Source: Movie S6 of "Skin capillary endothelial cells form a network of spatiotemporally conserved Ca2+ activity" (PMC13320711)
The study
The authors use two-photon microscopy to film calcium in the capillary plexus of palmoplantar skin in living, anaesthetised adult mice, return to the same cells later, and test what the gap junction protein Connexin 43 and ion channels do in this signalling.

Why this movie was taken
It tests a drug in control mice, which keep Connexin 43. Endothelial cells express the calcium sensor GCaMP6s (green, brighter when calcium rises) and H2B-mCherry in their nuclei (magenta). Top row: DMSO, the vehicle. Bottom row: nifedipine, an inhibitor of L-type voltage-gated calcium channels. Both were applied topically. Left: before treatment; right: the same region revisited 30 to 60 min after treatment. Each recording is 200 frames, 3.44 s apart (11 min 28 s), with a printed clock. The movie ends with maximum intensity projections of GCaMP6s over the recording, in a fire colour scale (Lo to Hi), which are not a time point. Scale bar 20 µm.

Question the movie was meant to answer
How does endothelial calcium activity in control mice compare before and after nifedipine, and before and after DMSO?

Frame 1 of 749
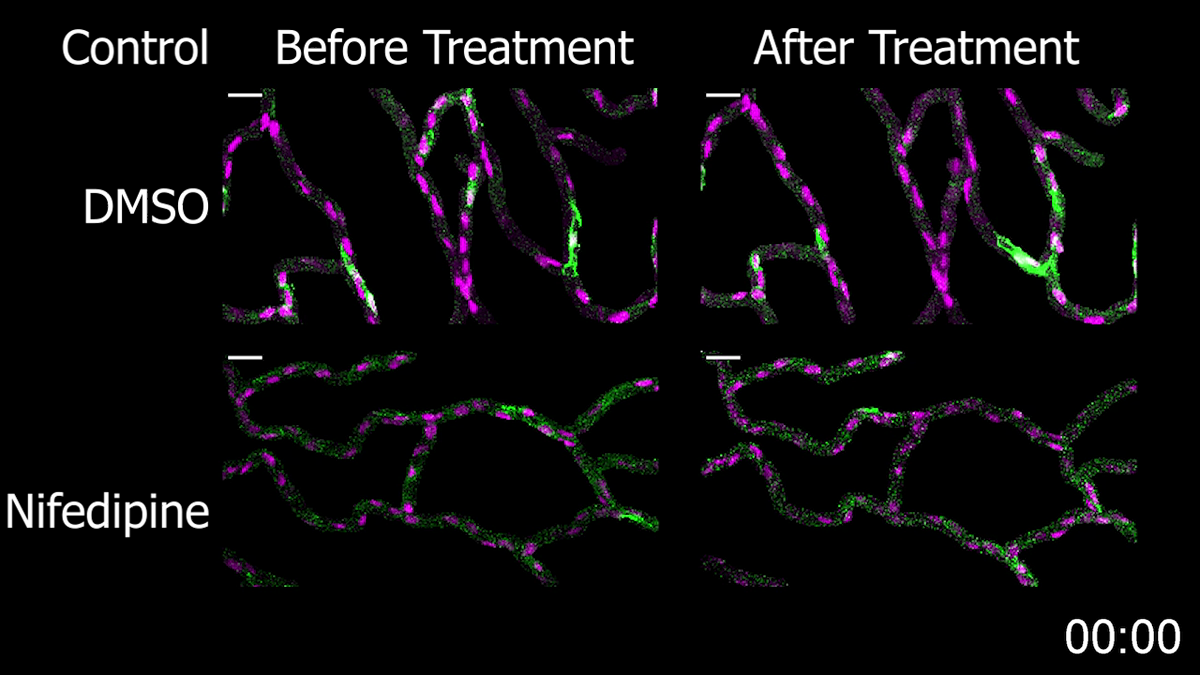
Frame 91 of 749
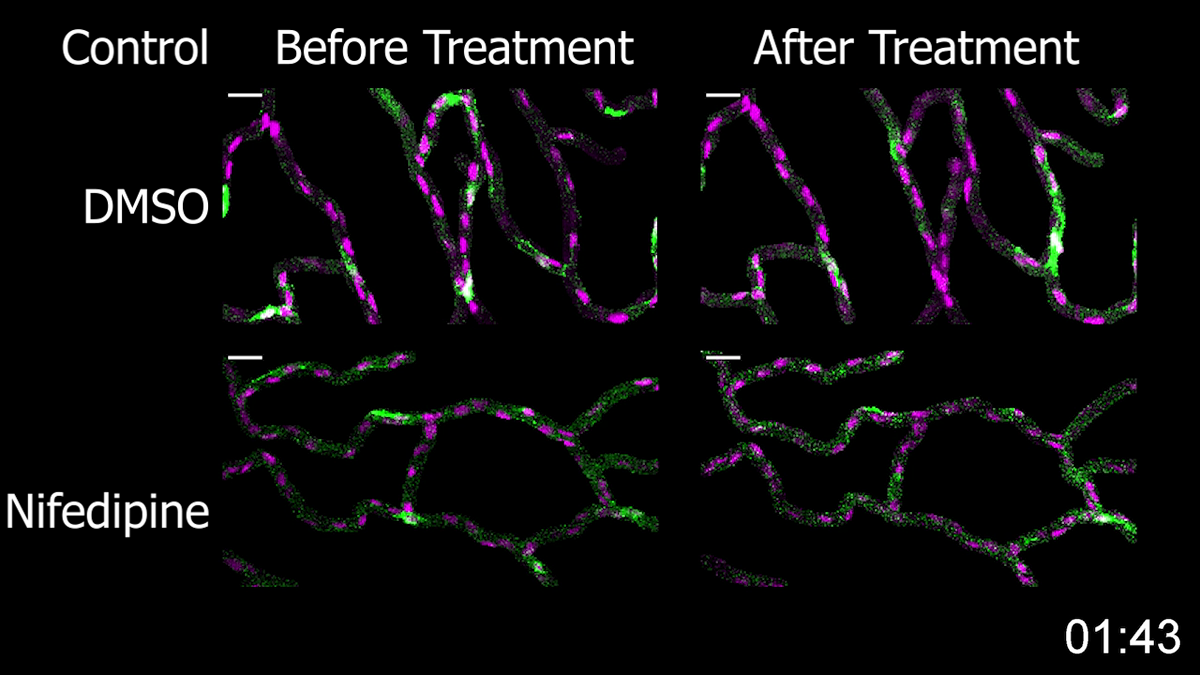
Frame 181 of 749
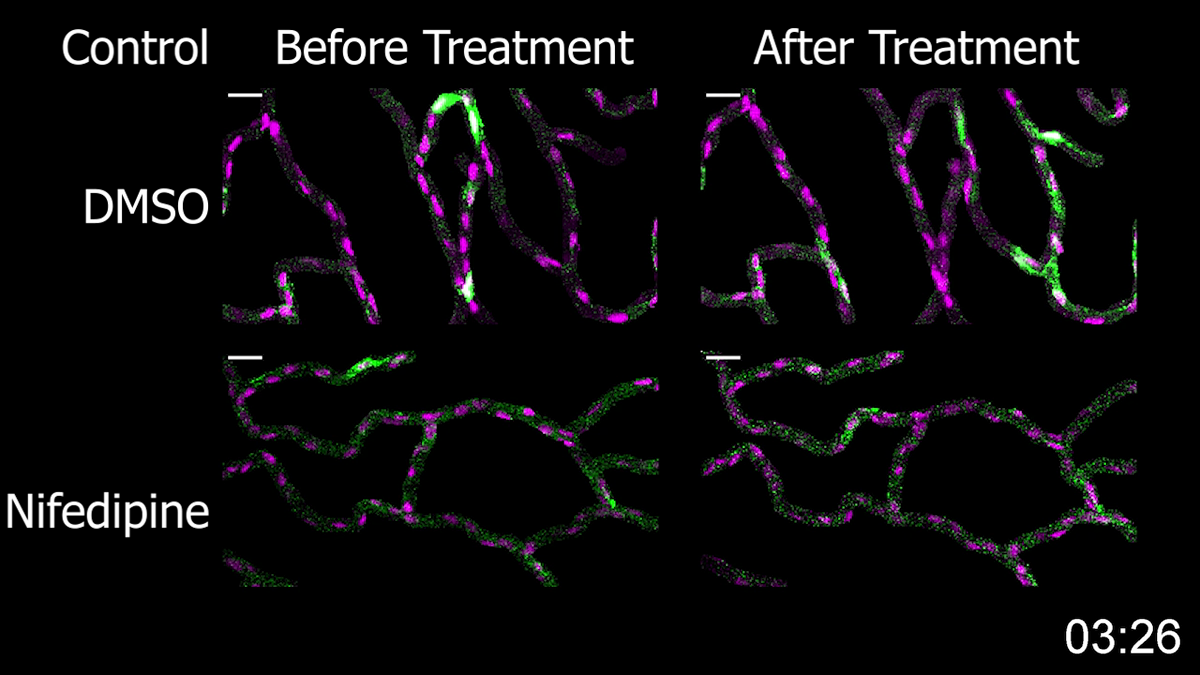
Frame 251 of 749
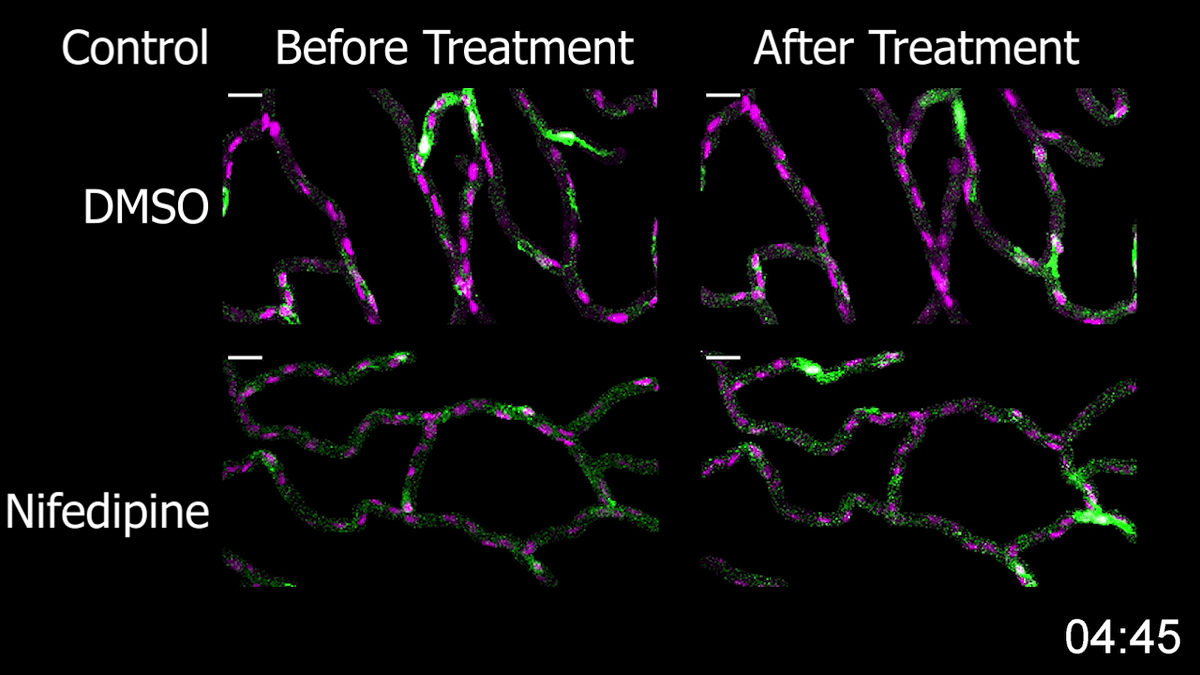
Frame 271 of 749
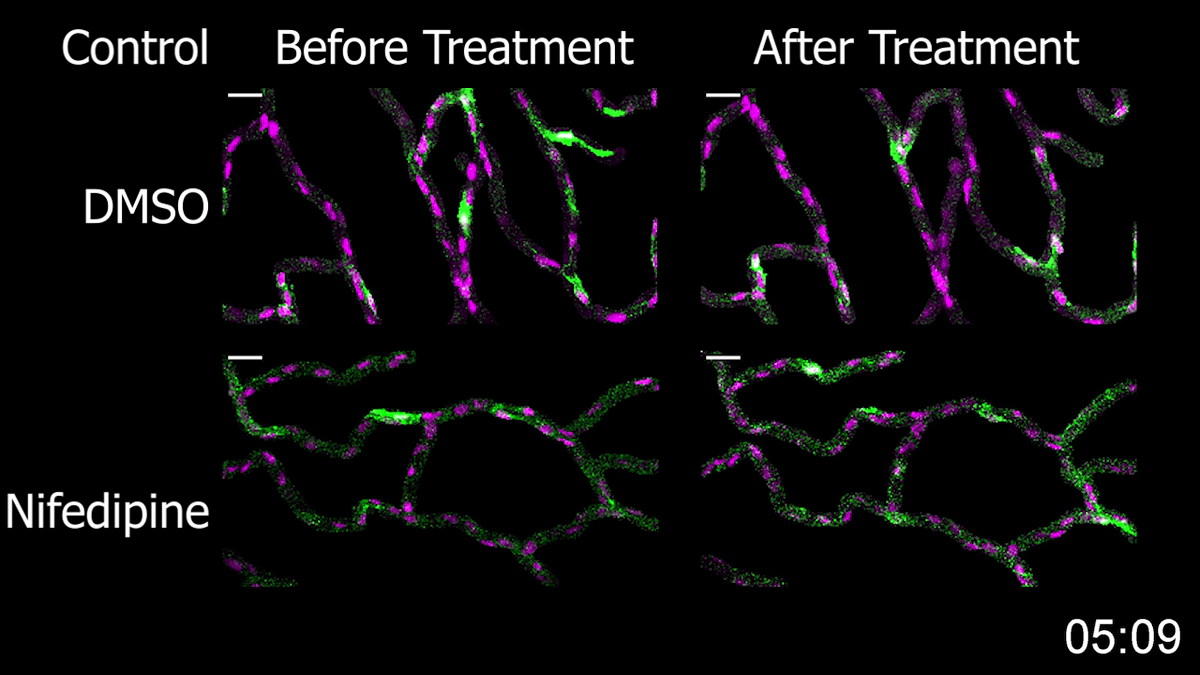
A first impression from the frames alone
One branch-point cell repeats minute-long plateaus about every 3 minutes, with similar spacing in both sessions. After DMSO, this cell is high at 00:00-00:44, from about 03:26 to 04:35, from about 06:14 to 07:27, and from 09:31 to about 11:00. The last three onsets are roughly 170-195 s apart. Before DMSO, it rises at about 05:19, is high again by 08:08 and again by 10:53, so the observed spacing is again roughly 165-170 s. The notes treat these as separate firings and do not test for a rhythm. A slow pacemaker kept by one cell or site for tens of minutes would differ from random firing. It could come from store refilling, local flow cycles or slow vasomotion, all of which are guesses. Few cycles were sampled and some onsets are only bracketed by the frames shown. The cell is also partly raised at other times, for example around 01:08-01:32 before DMSO.

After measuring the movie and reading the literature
Branch-point capillary cells fire repeatedly; no clock shown
A capillary site near a vessel fork in one mouse's skin switches its calcium on for about a minute again and again, but its full trace shows extra bursts and uneven gaps that random switching could produce, so a three-minute pacemaker is not shown.

What could not be tested comes first: whether this cell keeps time over 30-60 minutes, and whether flow drives it. The recordings last 11.5 minutes and hold no flow signal.

Capillary endothelial cells in resting skin switch calcium on and off. The first reader proposed that one cell by a fork does so on a three-minute clock, before and after vehicle. I recovered all 200 time points per recording and read the trace.

The events are real. After DMSO the site is on at the start, then rises at 217, 365 and 571 s and stays up for 45-96 s. Before DMSO it rises near 323, 485 and 650 s, as the reader said. Motion does not explain this (drift at most 0.5 px).

The regularity is not established. The sampled frames missed activity at 52-140 s and bursts at 261-300 s before treatment. With these, the four gaps are 210, 62, 158 and 169 s, and 0 of 3 ROIs beat a random two-state switch (p=0.22-0.52). After DMSO 2 of 3 ROIs do (p=0.014-0.017), but from two complete gaps at a site chosen because it looked rhythmic, and p is about 0.06 under a less random null. Random onsets are as even in 57% of trials before and 28% after.

Some measurements favour a rhythm. Before DMSO all 3 ROIs peak at 158 s; the reader's three onsets alone are unusually even (P=0.025), and merging nearby bursts gives P about 0.07. These depend on choices made after looking.

The limb is probably two cells: an upper part and a part around a second nucleus fire separately at several times. Borders are not labelled, so this is inferred.

In 13 panels, 19 of about 400 active sites passed the same test, near the 5% expected; 3 peaked near three minutes. S7 post-DMSO (7 of 46) and S2 day 0 (5 of 31) exceed 5%; in S7 six of seven peak at the window edge. The method finds true rhythm: it flagged the ticking clock digits in S4. In simulation it catches 5-10% jitter but only 39% of cases at 30%.

After DMSO neighbours do not follow the limb; before, some share bursts (correlations up to 0.48). The paper reports no apparent link between single events and flow in control mice. It shows this field as projections (Fig 3A), and uneven long events in other cells (Fig S2A). Zebrafish endothelial firing has been called non-periodic.

My conclusion, for this one site: real repeated firing, no demonstrated clock. The cause, including random release with a recovery time, is untested.

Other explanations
1) Slow pacemaker kept across both sessions: for simulated 75 s on / 110 s off cycles the test has power 1.0 at dwell CV 0.05-0.1, 0.72 at 0.2, 0.39 at 0.3, 0.18 at 0.5. Power was not computed for the shorter pre-DMSO dwells, so pre-DMSO absence argues against a tight clock but does not exclude a loose one. For: 158 s peak lag pre in 3 of 3 ROIs. About 0.07. 2) Loose rhythm only after DMSO: 2 of 3 ROIs p=0.014-0.017, 2 intervals, one site picked by eye. About 0.08. 3) Shared driver (flow cycles, vasomotion): not measured here. Limb-neighbour correlations -0.19 to -0.07 after DMSO, against a common driver; -0.03 to 0.48 before, with shared bursts near 330 and 490 s, which is partly for one. The nucleus just below the fork also passed the pre-DMSO scan (p=0.02, peak lag 272 s, not 3 min). The paper reports no apparent link between single events and flow in control mice. About 0.04. 4) Imaging artefact for the events: drift at most 0.5 px, red CV 0.024; about 0.01. Clipping flattens plateau tops. Sparse frame sampling made the pre-DMSO series look even, by skipping bursts.

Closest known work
Nearest, opened: PMC13320711 (source) - same tissue and field, repeated long events with uneven rasters, frequency and duration statistics; it does not test timing. What is left as new is only the timing test at this one site, which is mostly negative. PMC4720519 (opened, passages): zebrafish budding endothelial cells show 'sustained and non-periodic' oscillations, faster than once a minute, embryonic and angiogenic; same kind of repeated non-periodic firing, different setting. PMC2917103 (opened, passages): calcium spikes as random generation plus recovery time; simulations compared with astrocytes and other cells. PMC10754692 (opened, passages): random spiking with store depletion as slow refractoriness, HEK cells. PMC12393453 (preprint of the source) was seen in search only, not opened. Seven searches found no three-minute clock in adult skin capillary endothelium; only open papers by title and abstract were searched.

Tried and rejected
Whole-limb ROI (mixes two territories), replaced by three ROIs. Non-negative matrix factorisation supports two territories, but components overlap. Spectral peaks at 138, 172 and 229 s are adjacent bins of an 11-minute record and do not resolve a period. The two near-perfect S4 hits were clock digits. Post-DMSO p=0.014-0.017 was not taken as a finding: chosen site, 1 of 3 ROIs failed, p about 0.06 under a less random null. The survey used automatic nuclear peaks, not curated cells; some sites may be clock or overlapping cells, and neighbouring sites are not independent, so its 5% expectation is approximate. No site at the limb's own nuclei was flagged by the automatic survey in either session.

